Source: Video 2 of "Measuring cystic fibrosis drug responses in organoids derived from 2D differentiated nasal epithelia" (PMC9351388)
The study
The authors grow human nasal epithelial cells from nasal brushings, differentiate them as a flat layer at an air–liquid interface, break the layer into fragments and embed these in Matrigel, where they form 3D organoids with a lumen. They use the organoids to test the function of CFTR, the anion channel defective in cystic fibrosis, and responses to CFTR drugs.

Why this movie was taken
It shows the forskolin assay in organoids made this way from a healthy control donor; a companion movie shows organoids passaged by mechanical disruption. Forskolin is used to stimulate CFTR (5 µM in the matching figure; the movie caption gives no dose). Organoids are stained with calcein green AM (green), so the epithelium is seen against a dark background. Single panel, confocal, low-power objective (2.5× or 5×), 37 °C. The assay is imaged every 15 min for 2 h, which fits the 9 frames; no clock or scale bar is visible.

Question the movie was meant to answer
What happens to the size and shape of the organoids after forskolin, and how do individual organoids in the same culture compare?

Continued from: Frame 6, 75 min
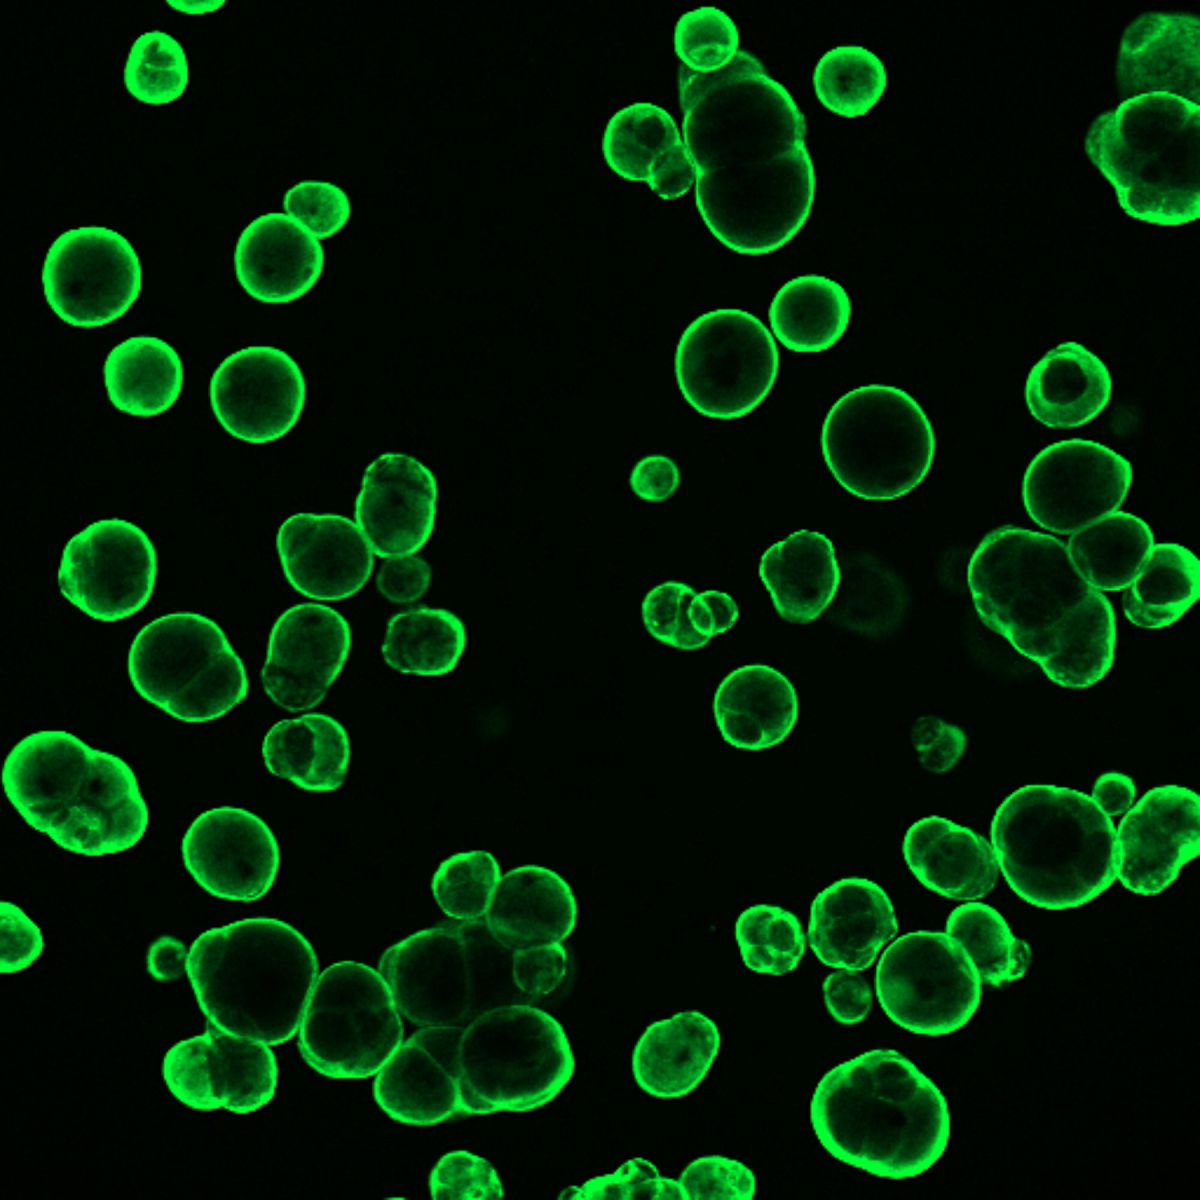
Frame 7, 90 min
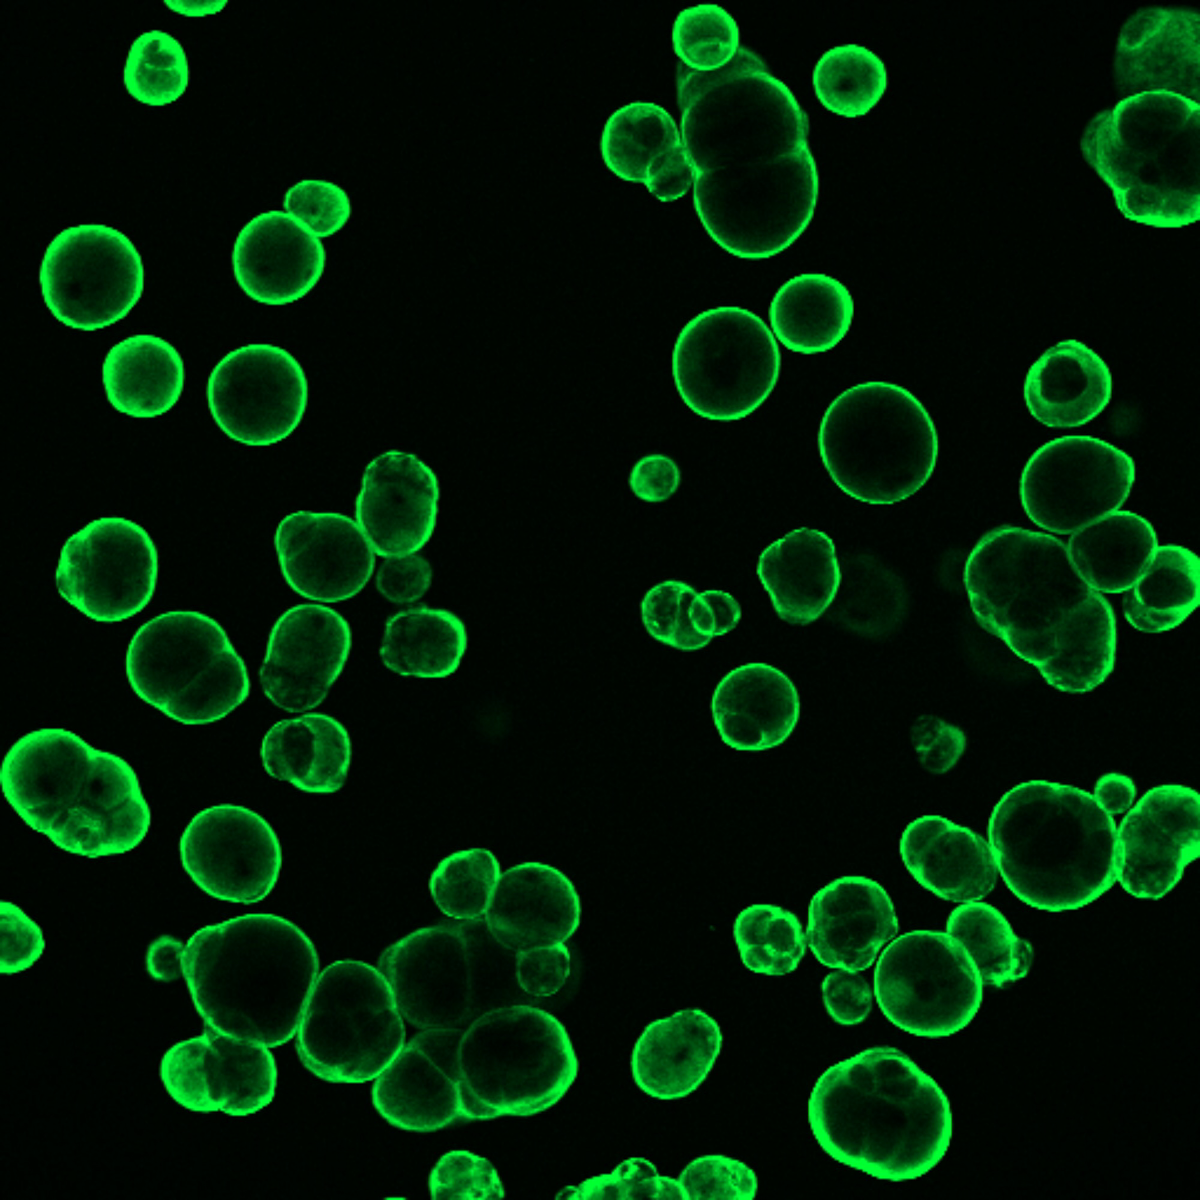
CFTR-driven secretion probably still fills the fastest lumens, but organoids in this shared bath are drawing further apart. The fastest single-cavity sacs have widened by about 5–6%, which for near-spheres is the volume they gained in the last interval. Others manage 3–4%, which in several is now a smaller volume step, and some have nearly stopped: one oval near the centre falls from about 5% to 1–3%, and a small round one shows no clear growth.

The organoid with a thick wall around a round lumen, which had kept pace for the first hour, has widened by only about 2%, and the smallest irregular one hardly changes. Because both share medium and drug with the fast swellers, their slowing probably reflects local differences: secretion may be falling, or leak, absorption or wall tension may be rising to balance it. Size alone cannot separate these.

In the lower cluster, swollen neighbours stay pressed together along flattened contacts, yet septa and separate walls hold, so stretching has not visibly merged any lumens there.

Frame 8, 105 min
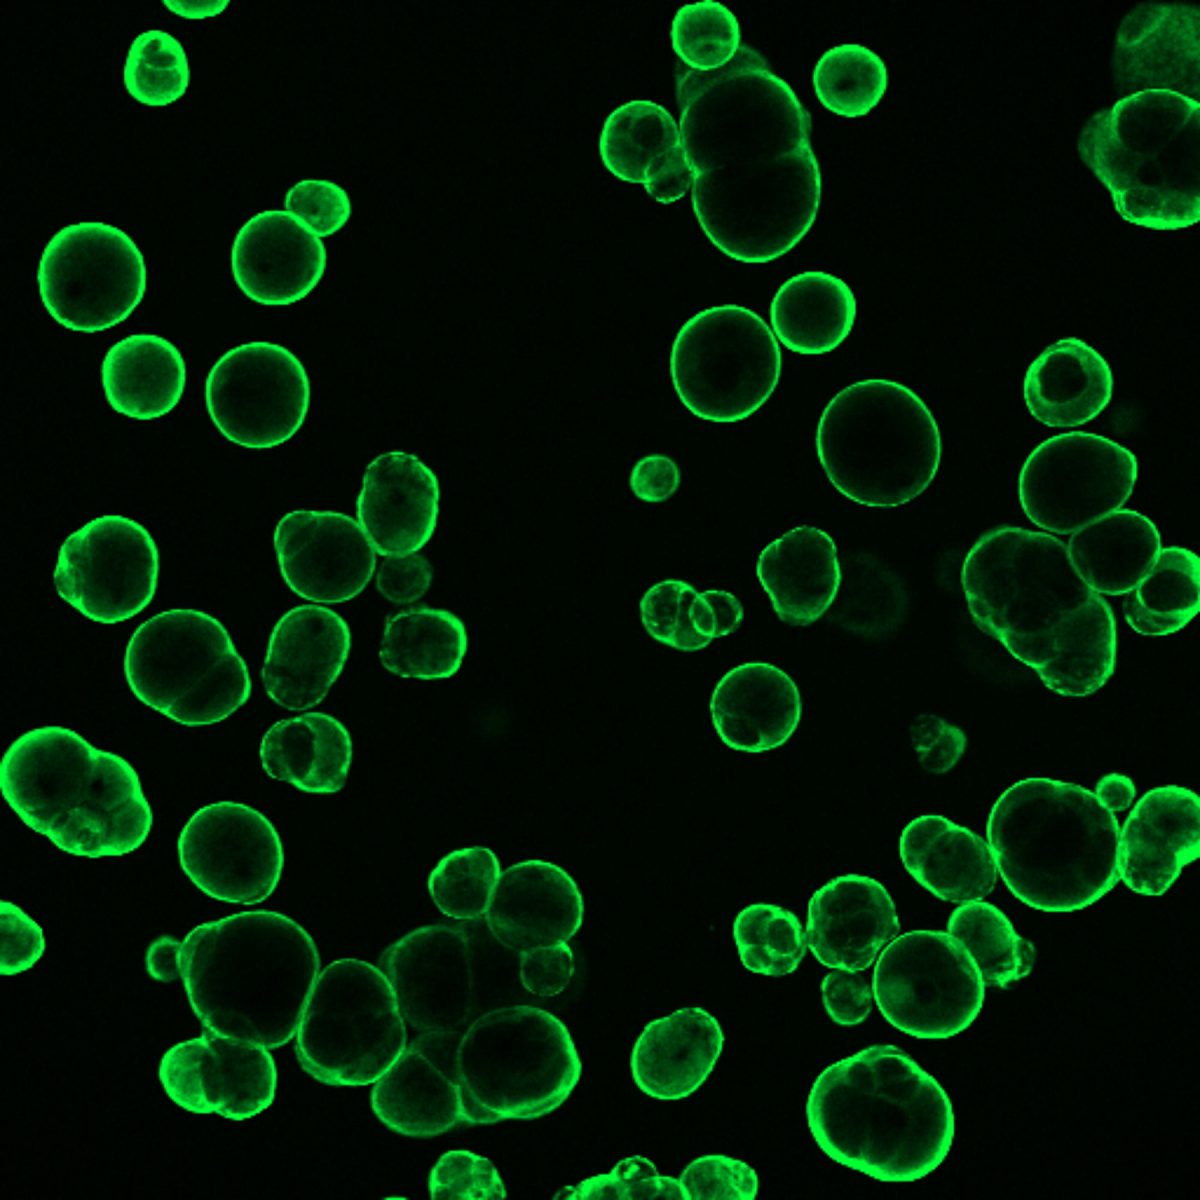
CFTR-driven secretion probably keeps filling the fastest lumens at nearly the same pace, since these single-cavity sacs have widened by another 4–5%. For near-spheres already this large, that adds about as much volume as the last step, so 105 minutes in they show no clear plateau. None has visibly burst, and their thin rims remain calcein-positive, so the living epithelium still holds its seal as it stretches.

Other organoids have almost stopped. Several oval ones with rough, uneven walls near the central cluster gain 2% or less, and one of them shows no growth; some small round ones have stopped too, and the thick-walled one gains about 2%. Their secretion may be weak, or fluid may now leak or be absorbed as fast as it enters; size cannot tell these apart.

Where the large sac in the lower cluster meets its small neighbour, its wall now overlaps the neighbour's near side, while the neighbour itself hardly moves. In a round organoid, the septum around a small side chamber has thinned and shifted toward the rim. That chamber is probably being compressed by the main lumen or opening into it. Other septa, including the tall sac's cross-wall, persist.

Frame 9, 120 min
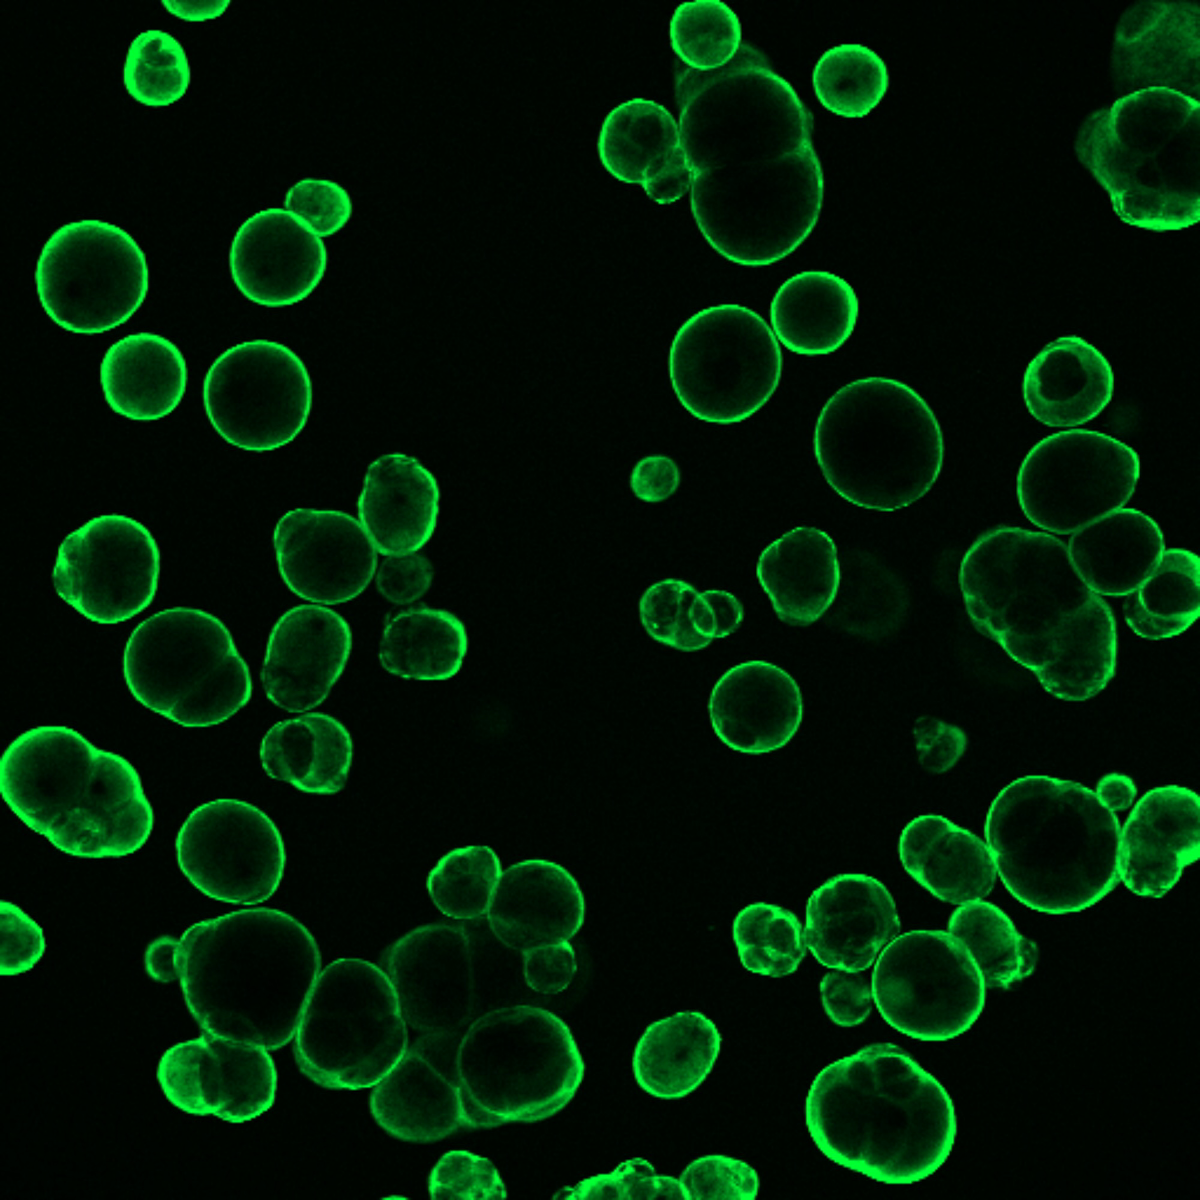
CFTR-driven secretion probably still inflates the most responsive sacs at two hours: the fastest have widened by another 3–4%, only slightly less volume than in the last step, so they show no clear plateau. They are now roughly 75–85% wider than at the start, or five to six times the volume if near-spherical. Their thin, calcein-positive rims suggest living cells that have flattened to cover about three times the surface without losing their seal.

Not every organoid still holds its gains. The ovals with rough walls have mostly stalled, and a separate oval one low in the field has narrowed by about 3–5%, perhaps as leak or absorption overtakes secretion, though a slight focus shift could explain so small a change. The thick-walled organoid gains only about 2%.

In the lower cluster, a round sac has almost closed the gap to its large neighbour. Most septa persist, but the small side chamber in one round organoid is now a shallow pocket with a barely visible septum, so it may have been flattened or opened into the main lumen. One healthy donor therefore yields responses from large to slight; without an inhibitor or unstimulated control here, CFTR's share remains inferred.

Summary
Forskolin raises cAMP, and PKA then opens CFTR. In these sealed nasal organoids, anion exit into the lumen should draw sodium and water after it and inflate the sac. At 0 min the living, calcein-retaining epithelium ranged from compact balls with narrow lumens to sacs already holding fluid. By 30 min nearly all had swollen, and the fastest round ones were about 30% wider. These reached about 50% at 60 min, 60–70% at 90 min and 70–85% at 120 min, or about five- to sixfold in volume if spherical. Their volume rose almost linearly, so secretion probably stayed steady while the cells flattened into thin rims. Other organoids swelled early, then slowed: some small round ones from about 45–75 min, and several rough-walled ovals after 75–105 min. One oval narrowed slightly by 120 min. None visibly burst. The thick-walled organoid with a round lumen kept pace for an hour, then slowed, ending about 70% wider; the smallest irregular one gained roughly 25–40%, almost all in the first hour.

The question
Forskolin treatment was followed by swelling in nearly all organoids, and their total sectioned area about doubled. Many single-lumen ones became smooth, thin-walled spheres, while multi-chambered ones became lobed as their septa stretched; 0, 30 and 120 min show this best. Individuals differ widely: fast spheres widened 70–85%, another smooth round one about 45% with almost no gain after 90 min, and two of the smallest round ones only about 10–25%. The 60, 90 and 120 min frames separate sustained swellers from those that level off. In the companion movie of serially passaged organoids, a few large ones swell and most hardly change, so swelling is far more uniform here. The movie answers the size and shape question clearly for this culture. It answers the mechanism only partly: it has no unstimulated or CFTR-inhibited control, one optical section cannot give true volumes, and it shows one donor. With a matching protocol, cystic fibrosis nasal organoids lack forskolin swelling until CFTR modulators restore it (PMC10511861), which supports the CFTR reading.

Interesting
First, several ovals that stall have rough, speckled rims, with one side dim from about 60 min. Stressed or shed cells, thin wall or leaky junctions could limit filling. The link is only moderate: some smooth, round organoids also stall, and the fastest sphere's rim becomes uneven as it thins. Adding a dead-cell dye and a luminal dextran, with ZO-1 staining afterwards, would test it.

Second, chambers within one organoid swell unequally. In the multi-chambered organoid at the left edge, one chamber enlarges greatly while its neighbours lag. In a round organoid, a small side chamber grows for about an hour; its septum then thins and shifts toward the rim until only a shallow pocket remains at 120 min. Chambers may differ in CFTR-rich cells or be compressed, or, in the second case, merge. Unequal growth is clear; the chamber's fate is uncertain. Z-stacks with CFTR and cell-type staining would help.

Third, steady filling is not confined to the fastest spheres. These gain about 0.6 of their starting volume every 15 min, while two compact round organoids gain only about 0.2, yet just as steadily for two hours. Each may therefore have its own secretion rate, perhaps set by its share of CFTR-expressing secretory cells, and stretch may not limit it. In airway epithelium, secretory cells use CFTR to secrete fluid while ionocytes use it to absorb fluid (PMC11527443), so cell mix could matter. Confidence is moderate, given the spherical assumption. Longer 3D imaging, with CFTR or NKCC1 inhibitors added midway and cell-type staining afterwards, would test this.

